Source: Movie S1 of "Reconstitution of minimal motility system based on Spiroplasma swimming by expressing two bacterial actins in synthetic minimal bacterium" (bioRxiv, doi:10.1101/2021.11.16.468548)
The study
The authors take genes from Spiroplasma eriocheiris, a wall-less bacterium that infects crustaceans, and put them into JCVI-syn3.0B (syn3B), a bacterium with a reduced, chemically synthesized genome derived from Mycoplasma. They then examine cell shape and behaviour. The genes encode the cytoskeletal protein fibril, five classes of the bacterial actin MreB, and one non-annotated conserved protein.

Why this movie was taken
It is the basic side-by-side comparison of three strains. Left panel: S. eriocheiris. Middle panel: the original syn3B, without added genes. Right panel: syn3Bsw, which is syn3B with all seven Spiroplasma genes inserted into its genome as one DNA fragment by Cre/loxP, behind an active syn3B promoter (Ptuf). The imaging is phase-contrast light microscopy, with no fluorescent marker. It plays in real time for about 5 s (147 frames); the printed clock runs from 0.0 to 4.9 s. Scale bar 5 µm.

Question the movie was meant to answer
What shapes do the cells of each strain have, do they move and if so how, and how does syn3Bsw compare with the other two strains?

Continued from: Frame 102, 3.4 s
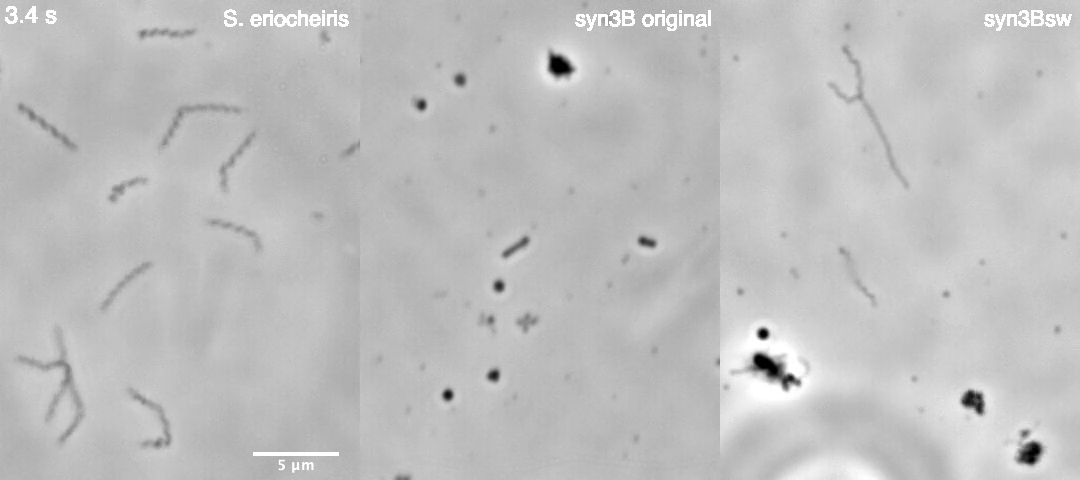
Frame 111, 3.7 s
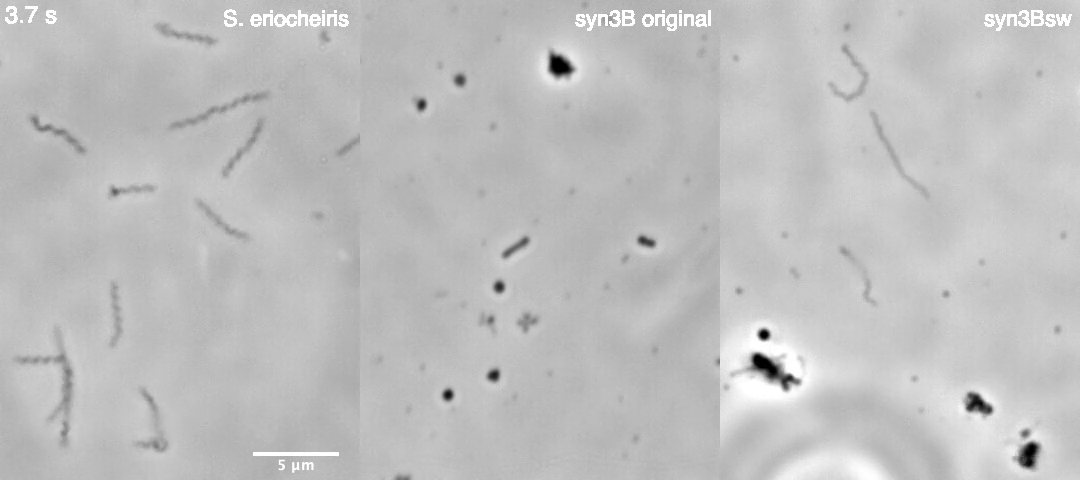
Syn3Bsw now shows its first convincing directed movement. The branched form comes apart at its junction: a nearly straight cell about 6 µm long, which had formed the long arm, leaves behind a separate hook. It was either two touching or overlapping cells, or dividing cells whose last thin link has just parted; the movie does not separate these. The departing cell's leading tip advances steadily, about 1.4 µm in 0.3 s (roughly 5 µm/s), and its rear follows. A shallow bend forms near the front and stays close to the tip's former position while the tip extends beyond it. This resembles the threading in S. eriocheiris and suggests that the added proteins can drive swimming, although one short run does not rule out elastic release from the neighbour. The single filament only kinks its lower end, its ends nearly fixed.

In S. eriocheiris, the cell freed earlier loses its corner at the tail and straightens as its front gains about 1.8 µm. A lower cell bends, then straightens on a new heading. Original syn3B remains rigid.

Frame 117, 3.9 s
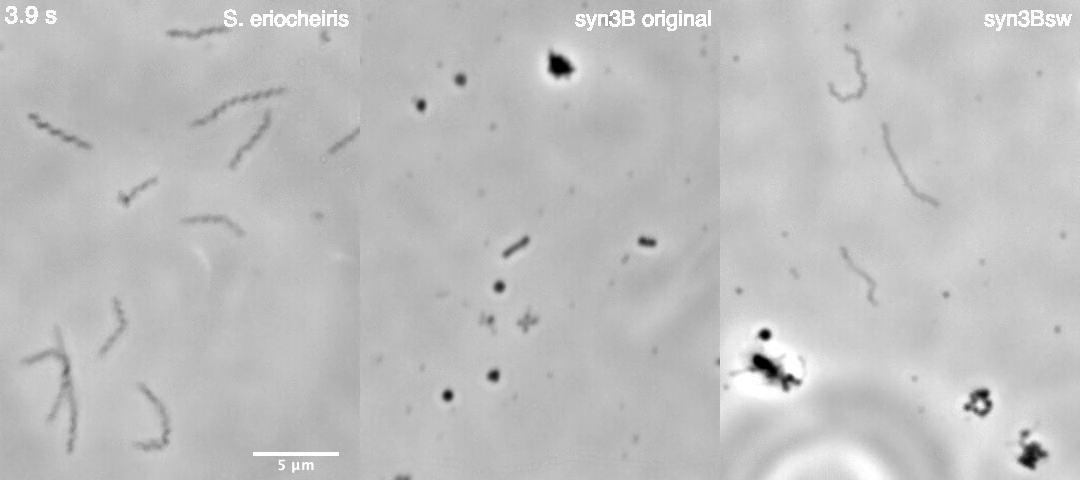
Syn3Bsw sustains its directed run. The cell that left the hook advances a further 0.7 to 1 µm in about 0.2 s, still roughly 4 to 5 µm/s, and its rear keeps pace while the gap to the hook widens. Its front segment turns onto a new heading as the body bows into an arc. Continued travel after separation makes elastic release less likely and supports propulsion by the added proteins, probably through a handedness switch near the front. No clear helix is resolved, so this remains inference. The hook becomes more angular without travelling. The single filament loses its lower kink, then re-forms it at nearly the same site, its ends fixed, favouring local switching or thermal flexing. A clump opens into a ring or turns.

In S. eriocheiris, a straight cell alongside the freed swimmer forms a bend near one end, with about 1 µm beyond it. A cell below that bends too, and the segment ahead of its bend reaches about 2.5 µm. Both are starting strokes that turn them. Original syn3B remains rigid.

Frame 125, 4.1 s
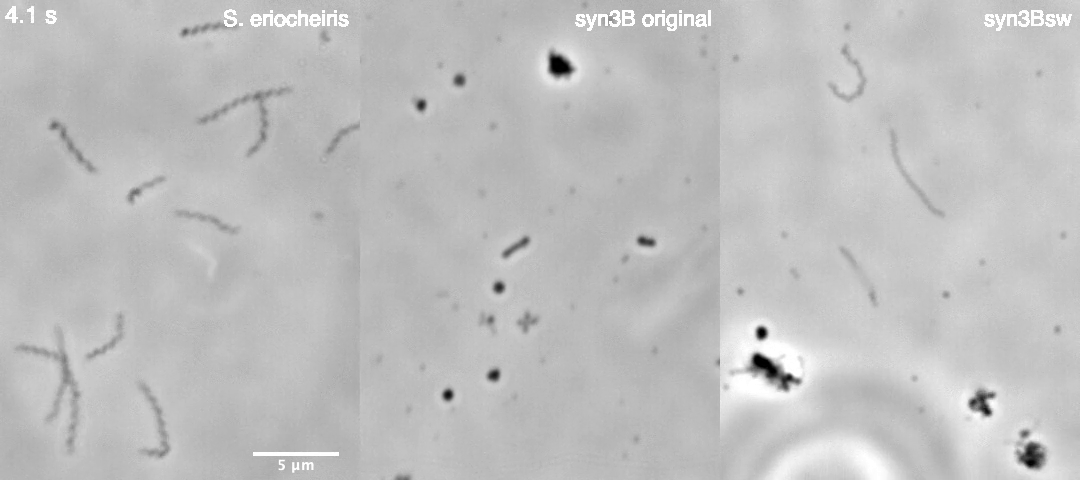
Syn3Bsw now adds a stroke-like sequence to its directed run. In the cell swimming away from the hook, a corner forms at mid-body and stays nearly in place while the cell advances through it. The segment ahead lengthens from about 2.5 to 3 µm as the rear part is drawn in, then the corner relaxes into an arc. Both ends gain about 0.7 µm in just under 0.3 s, roughly 2.5 µm/s, so the cell has slowed. This links bend passage to travel in the engineered strain, probably through a rearward-moving handedness boundary. The single filament sheds its lower kink at the nearby tip and straightens, its ends still fixed, so losing a bend does not by itself give propulsion.

S. eriocheiris does the same faster: the far-left cell carries a bend to its tail, where only a small hook is left, and gains about 1.4 µm on a steeper heading. The cell that had bent beside the freed swimmer meets that neighbour, and its rear segment shortens to about 1.3 µm. Original syn3B remains rigid.

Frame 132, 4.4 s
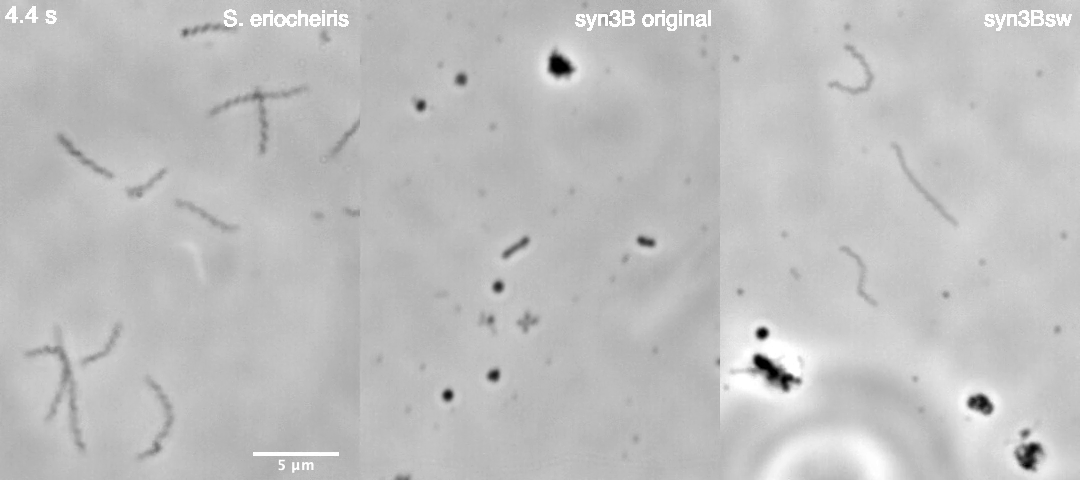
Syn3Bsw continues its run. The swimming cell's leading tip briefly kinks, and a bend then appears farther back and ends up faint near the rear as the cell straightens on a new heading. Both ends gain about 0.9 µm in just over 0.2 s, nearly 4 µm/s, so the cell is recovering from its slower passage. This again fits a handedness boundary passing rearward, although no helix is resolved.

The single filament bends actively or thermally but goes nowhere. Separate bends arise near both tips and shift about 0.4 to 0.8 µm toward mid-body, turning the straight cell into a stepped S while its ends stay fixed. This revives local bend travel. Bends converging from opposite ends might cancel each other's thrust, but the lower tip has held as still as the immobile syn3B spheres and the upper tip has hardly moved, so ends stuck to the glass are the likelier reason. The hook re-forms its corner without travelling, and a clump compacts or turns.

In S. eriocheiris, the far-left cell gains about 1 µm at its front, while the lowest cell's corner opens into an arc. Original syn3B remains rigid.

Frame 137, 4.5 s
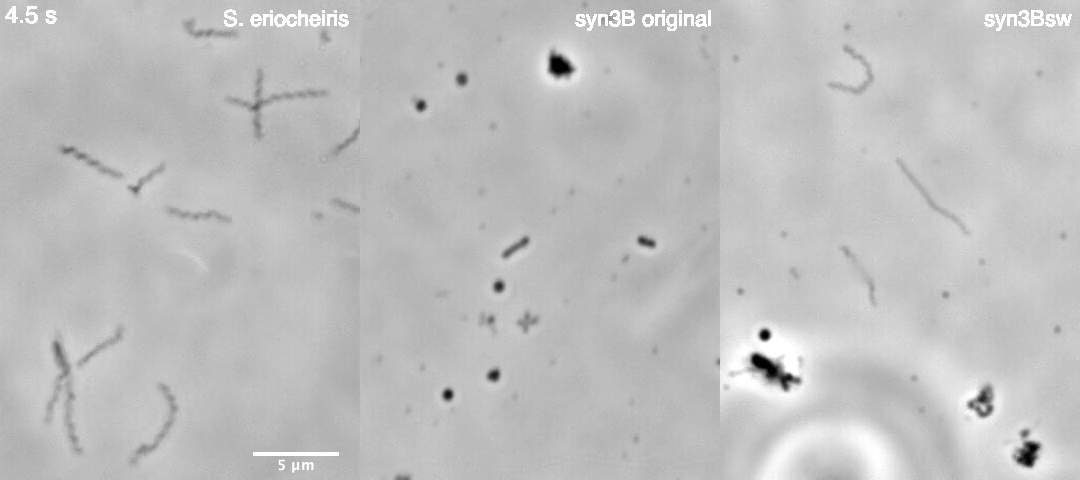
Syn3Bsw keeps up its run and picks up more speed. Both ends of the swimming cell gain about 0.9 µm in just under 0.2 s, 5 to 6 µm/s, so the slowing around 4.1 s was temporary. A new bend lies about 2 µm behind the leading tip and turns the front segment onto a shallower heading. This probably marks a fresh handedness switch beginning near the front.

The single filament loses its stepped S without travelling. Its ends stay as far apart as before, while its upper half blurs, so some of the bent length has probably bowed out of focus. Its apparent straightening is therefore partly projection, and held ends remain plausible. A clump opens into a ring or turns.

In S. eriocheiris, the T-shaped pair becomes a cross as each cell moves about 1 µm along its own axis. They slide past one another, probably at slightly different depths. Original syn3B remains rigid.

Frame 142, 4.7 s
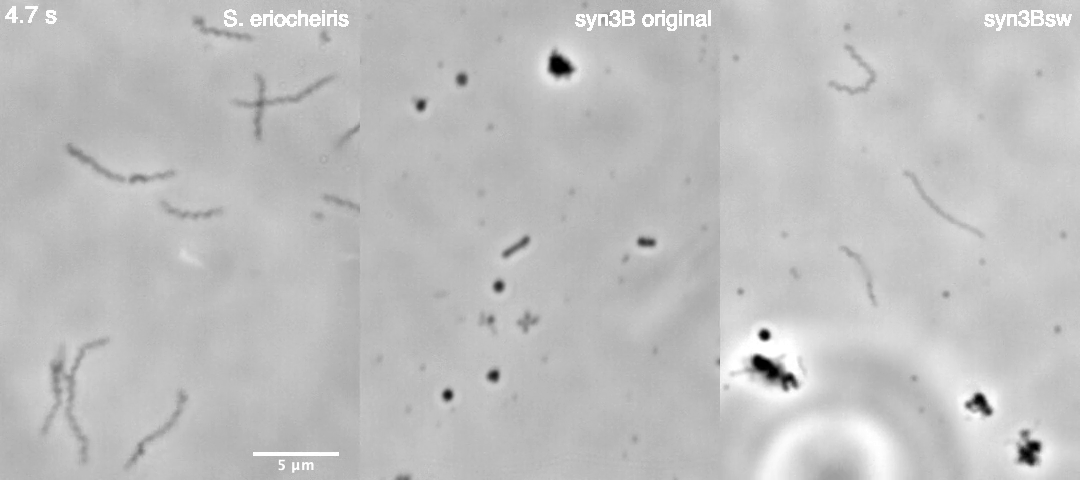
Syn3Bsw turns while keeping its pace: both ends of the swimming cell gain about 0.9 µm in just under 0.2 s, roughly 5 to 6 µm/s. The corner behind its leading tip spreads into a smooth arc and the front swings further onto the shallower heading, so the proposed front handedness switch probably steers as well as propels. The single filament still goes nowhere; its lower kink fades toward the tip and a new one forms near the other end, while both ends hold, consistent with attachment to the glass.

S. eriocheiris starts a fast stroke in one of the crossing cells. A bend appears about 1 µm behind its leading tip and lies about 2.5 µm behind it roughly 0.1 s later, while the front gains about 1 µm and turns. Here the bend slips rearward through the liquid, so not all of its travel becomes propulsion. The lowest cell's arc opens into a shallow S.

Original syn3B remains rigid.

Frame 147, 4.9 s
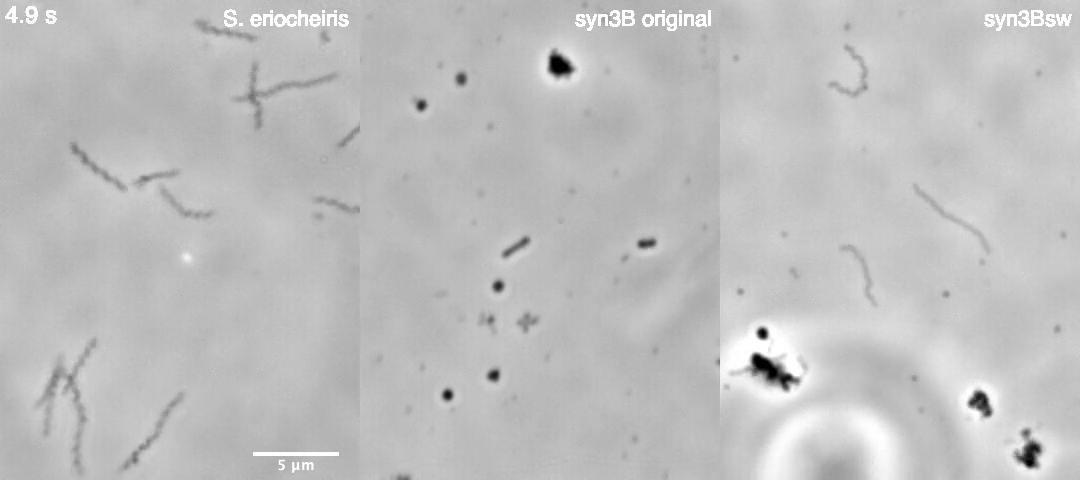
Syn3Bsw ends the movie still swimming, and it seems to finish one stroke while starting another. In the travelling cell, a corner briefly shows near the rear and is gone by the next moment, while the leading tip bends onto a steeper heading. Both ends gain about 0.9 µm in just under 0.2 s, roughly 5 to 6 µm/s. This fits handedness boundaries starting at the front and leaving at the tail, although handedness is unresolved. The single filament re-forms a stepped S with both ends fixed, so bending and travel remain separable. The hook rounds its corner in place; its fine waviness is probably a projected helix.

S. eriocheiris shows bending without travel too: one crossing cell straightens with almost no advance, while its partner moves about 0.7 µm. The neighbouring end-to-end cells part as the left one straightens. A cell far out of focus, until recently a crescent, foreshortens to a dot, so it probably now stands on end; swimming is not confined to this plane.

Original syn3B stayed rigid throughout. The inserted genes therefore probably confer both filament shape and propulsion, but unevenly, since only one syn3Bsw cell clearly swam here.

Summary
*S. eriocheiris* swims by bending a helical body. In other work, switches in helix handedness start at the front and travel along the cell, rotating it (PMC8432965); MreB acting with the fibril ribbon probably drives them. Here, bends form near the leading end and pass rearward as cells advance at about 4–8 µm/s. The cleanest stroke, in an isolated cell, took about 0.3 s (3.1–3.4 s). One cell made two successive strokes (0.8–1.6 s): its bends slipped rearward or stayed almost fixed in the liquid, and its zigzag looked different on either side. A swimmer crossing a short stationary cell carried two bends at once (2.3–2.6 s). Some cells bent without advancing.

Original syn3B stayed as spheres and short rods, moving by only hundredths of a micrometre for 4.9 s, so they were probably stuck to the glass.

In syn3Bsw, some cells were thin filaments that bent repeatedly from 0.4 s, at first with little net travel. By 3.7 s the apparent branched form had separated into a hooked cell and a straighter one. The straighter cell travelled about 4 µm between 3.9 and 4.9 s, slowing to about 2.5 µm/s (3.9–4.1 s) and then reaching 5–6 µm/s, with bends passing along it (clearest at 4.1 s). The hooked cell and the single filament bent in place.

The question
Partly answered. Shape and motility differ clearly. *S. eriocheiris* cells are visibly helical swimmers (0.0, 1.2 and 3.4 s), with a zigzag spacing of 0.8–0.9 µm that matches the roughly 0.81 µm pitch measured elsewhere (PMC5289999). Original syn3B is compact and does not bend or swim, although attachment limits what its stillness shows. syn3Bsw is mixed: clumps, a round body and thin filaments, with faint waviness best seen in the hook (3.9 and 4.9 s). Its filaments bend actively or thermally, and one clearly swims (3.7–4.9 s), more slowly than the fastest *S. eriocheiris* cells but overlapping their range. The inserted genes therefore probably confer both filament shape and propulsion. The movie does not establish handedness, the fraction of swimmers, or which of the seven genes matter.

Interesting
1. The single syn3Bsw filament and the hook kept both ends nearly fixed while their middles bent; the filament's lower tip was as still as the immobile syn3B spheres, and at 2.1 s its middle bowed out of focus. Their poles probably stick to the glass, hiding motility. In other work, syn3B cells carrying MreB4 and MreB5 and held at their poles also move, but kinks do not fully reach the pole (PMC13310577). Fairly sure of the pattern, moderately sure of the cause. Test: passivate the glass, then count swimmers.

2. Bends in the single syn3Bsw filament arose near both tips (4.4 s) and shifted in opposing directions, whereas *S. eriocheiris* bends usually ran front to rear. syn3Bsw may lack a *Spiroplasma* factor that sets polarity, such as the dumbbell structure proposed to fix the ribbon at the front (PMC8432965), but attachment at both ends could do the same. Low confidence, from one cell; the swimmer did seem to bend from the front. Test: kymographs of many free cells, and tagged proteins or cryo-electron tomography to look for a structure at the tip.

3. One smaller syn3Bsw clump repeatedly opened, compacted or turned (a ring at 3.9 s, compact by 4.9 s), while the original syn3B clumps hardly changed. Filaments inside it may pull on their neighbours after incomplete separation, but Brownian tumbling could look similar, especially if the syn3B clumps are attached. Low confidence. Test: membrane-stained three-dimensional imaging, energy depletion and MreB ATPase mutants.

